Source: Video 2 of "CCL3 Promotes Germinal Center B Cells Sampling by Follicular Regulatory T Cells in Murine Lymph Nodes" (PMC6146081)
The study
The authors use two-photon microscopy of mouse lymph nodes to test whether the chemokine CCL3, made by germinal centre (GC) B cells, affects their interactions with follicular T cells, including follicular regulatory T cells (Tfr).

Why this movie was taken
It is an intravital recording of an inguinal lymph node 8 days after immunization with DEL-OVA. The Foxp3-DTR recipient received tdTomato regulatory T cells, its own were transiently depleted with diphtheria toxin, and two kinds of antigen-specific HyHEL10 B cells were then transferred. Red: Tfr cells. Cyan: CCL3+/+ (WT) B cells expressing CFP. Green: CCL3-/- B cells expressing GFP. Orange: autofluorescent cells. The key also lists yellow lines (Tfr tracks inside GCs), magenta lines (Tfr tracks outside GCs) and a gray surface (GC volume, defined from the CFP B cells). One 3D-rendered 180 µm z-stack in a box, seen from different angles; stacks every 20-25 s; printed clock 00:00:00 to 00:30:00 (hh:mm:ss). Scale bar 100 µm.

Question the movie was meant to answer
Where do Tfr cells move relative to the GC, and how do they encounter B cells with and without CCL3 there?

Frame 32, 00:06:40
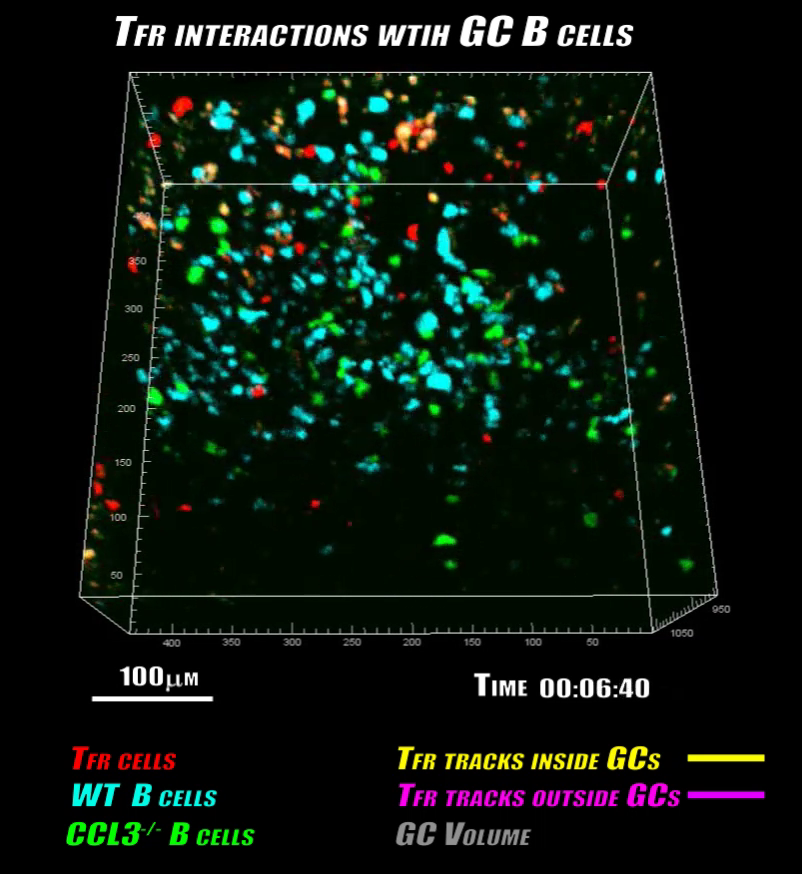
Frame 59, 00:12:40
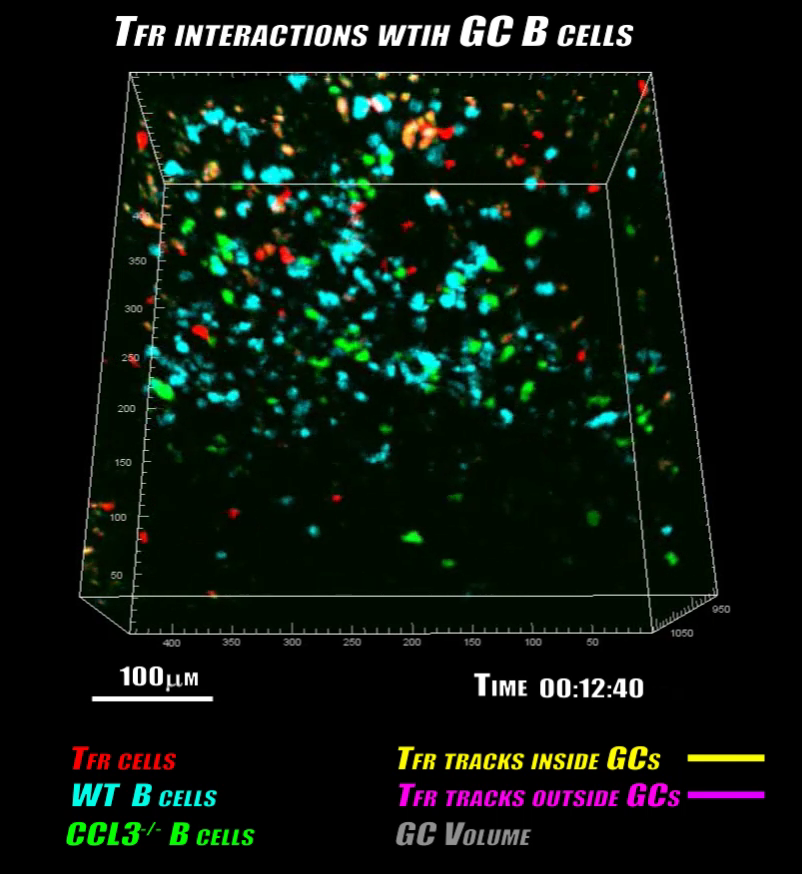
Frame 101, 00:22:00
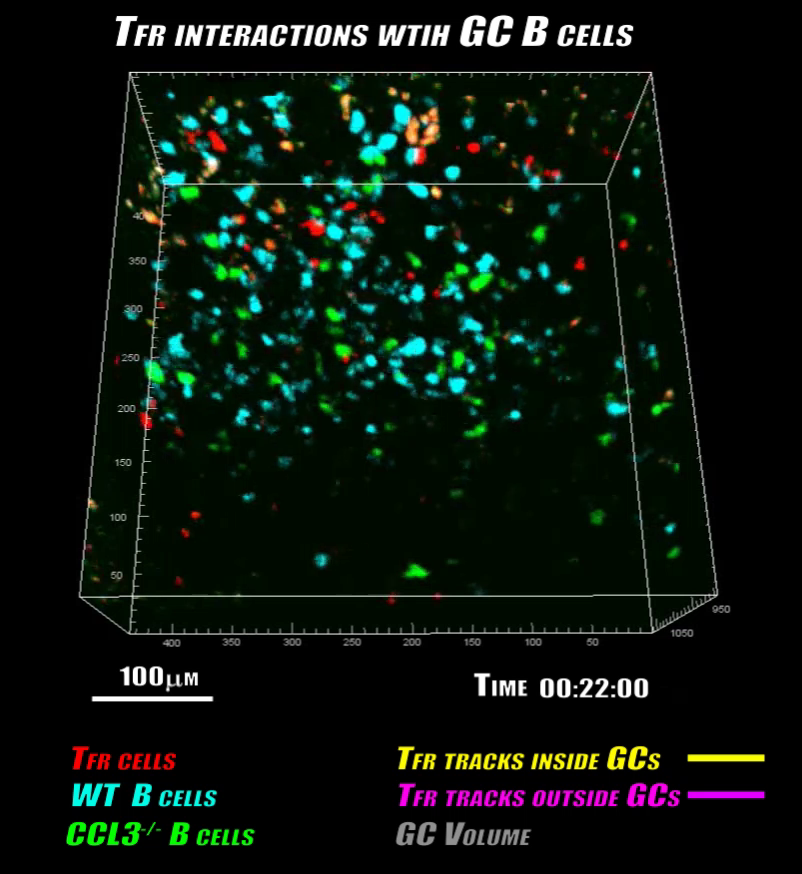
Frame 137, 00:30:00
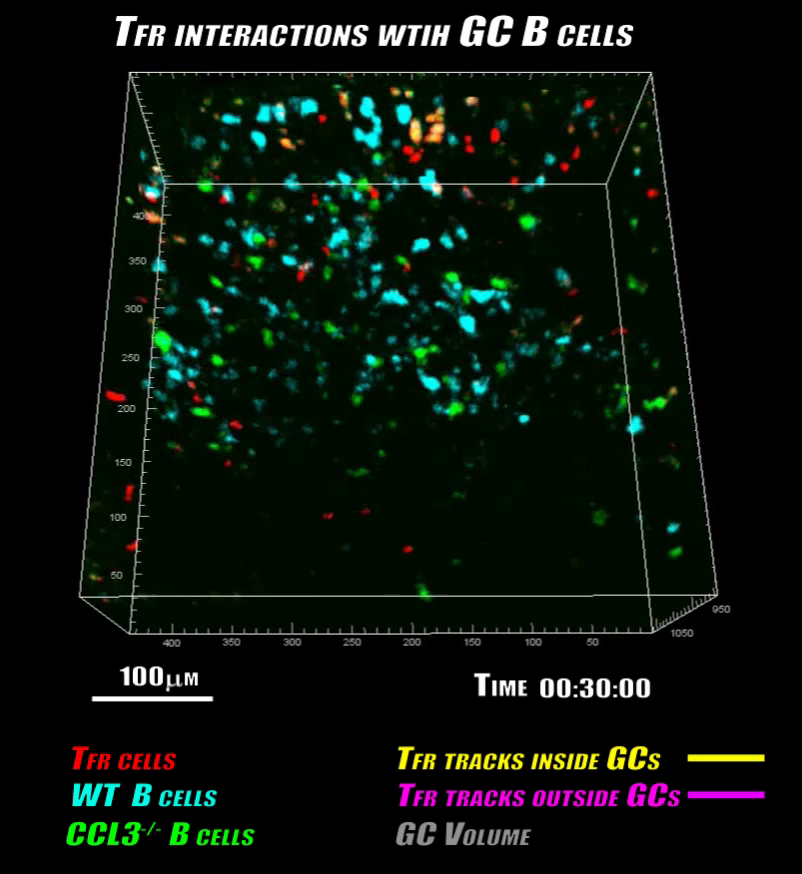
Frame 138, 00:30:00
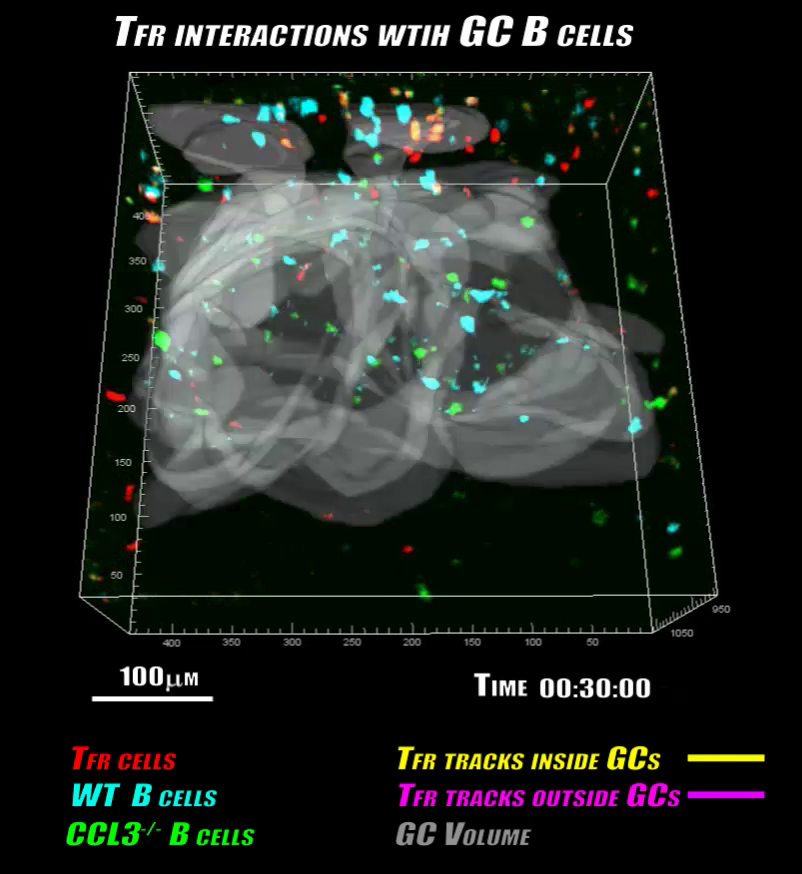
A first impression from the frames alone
Regulatory T cells gather into a small cohort, and two of them appear to drift side by side for minutes. Frames: few bright tdTomato+ cells lie here at the start. From about 16:40 a group forms around an autofluorescent cell, and at 18:40-20:40 it moves off. From about 22:00 to 25:00 three or four cells remain close together, including two small ones that keep nearly the same spacing while shifting slowly the same way. Inference: Tfr cells may follow a shared cue or scaffold, or pair with each other, instead of searching independently. A local niche such as follicular dendritic cells, a macrophage, or a focus of CCL3-producing B cells could hold them. Gradual recruitment by imaging damage is also possible. Identity across sampled frames is assumed.

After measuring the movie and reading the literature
No regulatory T-cell cohort, only passing neighbours
A few regulatory T cells in a mouse lymph node come near each other on screen, but at full rate they cross and part again, their number there does not rise, and the two pairs followed do not travel side by side.

What could not be tested comes first: raw z-stacks are not available, so depth within each pair is unresolved, and no label shows stroma, macrophages or CCL3.

The first reader saw regulatory T cells gather round an autofluorescent cell, leave as a group, and two of them drift side by side. The raw material is there. A red clump overlies a fixed orange cell until about 17 min, then separates into a large cell (C) and a small one (D). Both travel right and meet again at about 25 min. Two others (A, B) lie above them at 22-25 min.

The story does not hold. Neither of the two pairs keeps its spacing (16-41 and 17-37 pixels), and both end with opposed headings. Neither passes a test for side-by-side drift. Across 135 tracks one pair passes, elsewhere in the field, against 0.49 expected by chance (p=0.39). The same test readily finds two planted pairs. Looser pairing could be missed. An earlier, weaker shuffle also found no excess, here or in Movie 1.

Nor do cells gather. The local count of red objects falls, then returns to its earlier level; late over early is 0.89, well within 74 other windows. An apparent rise came from orange cells and from large objects counted twice.

The movie's ending helps. My tracks of C and D overlie those drawn by the authors, which turn from yellow (inside the germinal centre) to magenta (outside), while A and B are yellow. Triangulating the drawn tracks through the rotation places A and B deeper than C and D. So for most of the event the supposed group is split by the germinal-centre border.

Three results lean the other way: a modest excess at 24-36 pixels in the chosen late window (1.46), made by the pairs that drew attention; depth ranges of C and D that overlap; and C crossing D's earlier path within 1-2 pixels. Field-wide, though, cells do not re-visit each other's positions more at short lags.

The source paper says most Tfr cells move round the outer edge of the germinal centre, and Fig 6C shows dense crossing tracks here. Near passes are expected in such a place (inference). Neither text nor figures analyse Tfr-Tfr proximity.

Verdict: the cells are real, the cohort is not; chance near passes in a flattened stack, about 88%.

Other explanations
1. One real brief C-D encounter. For: same side of the GC border, overlapping depth ranges, shared heading to about frame 89. Against: separation s.d. 6.5-13 px, opposed headings later. About 8%; it would not be a cohort.
2. Shared scaffold or path re-use. For: C later crosses D's path within 1-2 px, B pauses within 1-2 px of A's path. Against: across concurrent tracks, re-visiting another's position is not more common at short lags (3.9, 6.1, 5.7, 4.6 per 10,000 point pairs at 1-3, 3-5, 5-8, 8-15 min). The rate for tracks that do not overlap in time falls with lag (35 to 5), but these include one cell broken into two tracks, so it is not a test. No stromal label. About 3%.
3. Niche at the autofluorescent cell. For: clump overlies it for minutes. Against: contact in depth untested, cells leave, no rise. About 4%.
4. CCL3 focus. No CCL3 reporter, so untested. Against: A sits beside a green CCL3-/- cell at frames 108-125 in projection. About 2%.
5. Laser-damage recruitment. Against: no local rise; objects per image fall from 45 to 36. Power was not varied. About 2%.
6. Tissue drift. Against: about 0.1 px per image v 2.3 px cell motion. About 1%.

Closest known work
PMC6146081 (source, opened) is nearest: same cells and tracks; most Tfr move around the outer GC edge, contacts with B cells mostly under 5 min. It does not test Tfr-Tfr proximity. All that is left as new here is a negative for one movie.
PMC8222975 (opened in passages): Tfr review calling for imaging; no cohorts in passages read.
PMC4865483 (opened in passages): T cells in paracortex moving over FRC/DC networks; bears on the scaffold rival, different zone.
Abstract openings only: PMC4334969 (CD8 T-cell motion and drift artefacts), PMC13405546 (T-cell streaming in zebrafish fin), PMC6143661 (CD8 aggregates in tumours): real co-movement or clustering in other settings.

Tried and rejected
Raw peak counts and 8-16 px density: split objects and fixed orange cells. First 3D distances (A-B 24-40 um, C-D 15-36 um): over-precise, since random rays also scored a median 1.0 and wide depth ranges fitted. First companion shuffle: weak, 8 planted pairs gave only p=0.20; replaced by the side-by-side test, which detects 2 planted pairs. Planted pairs keep a fixed offset with 1 px jitter, so looser pairs could still be missed.

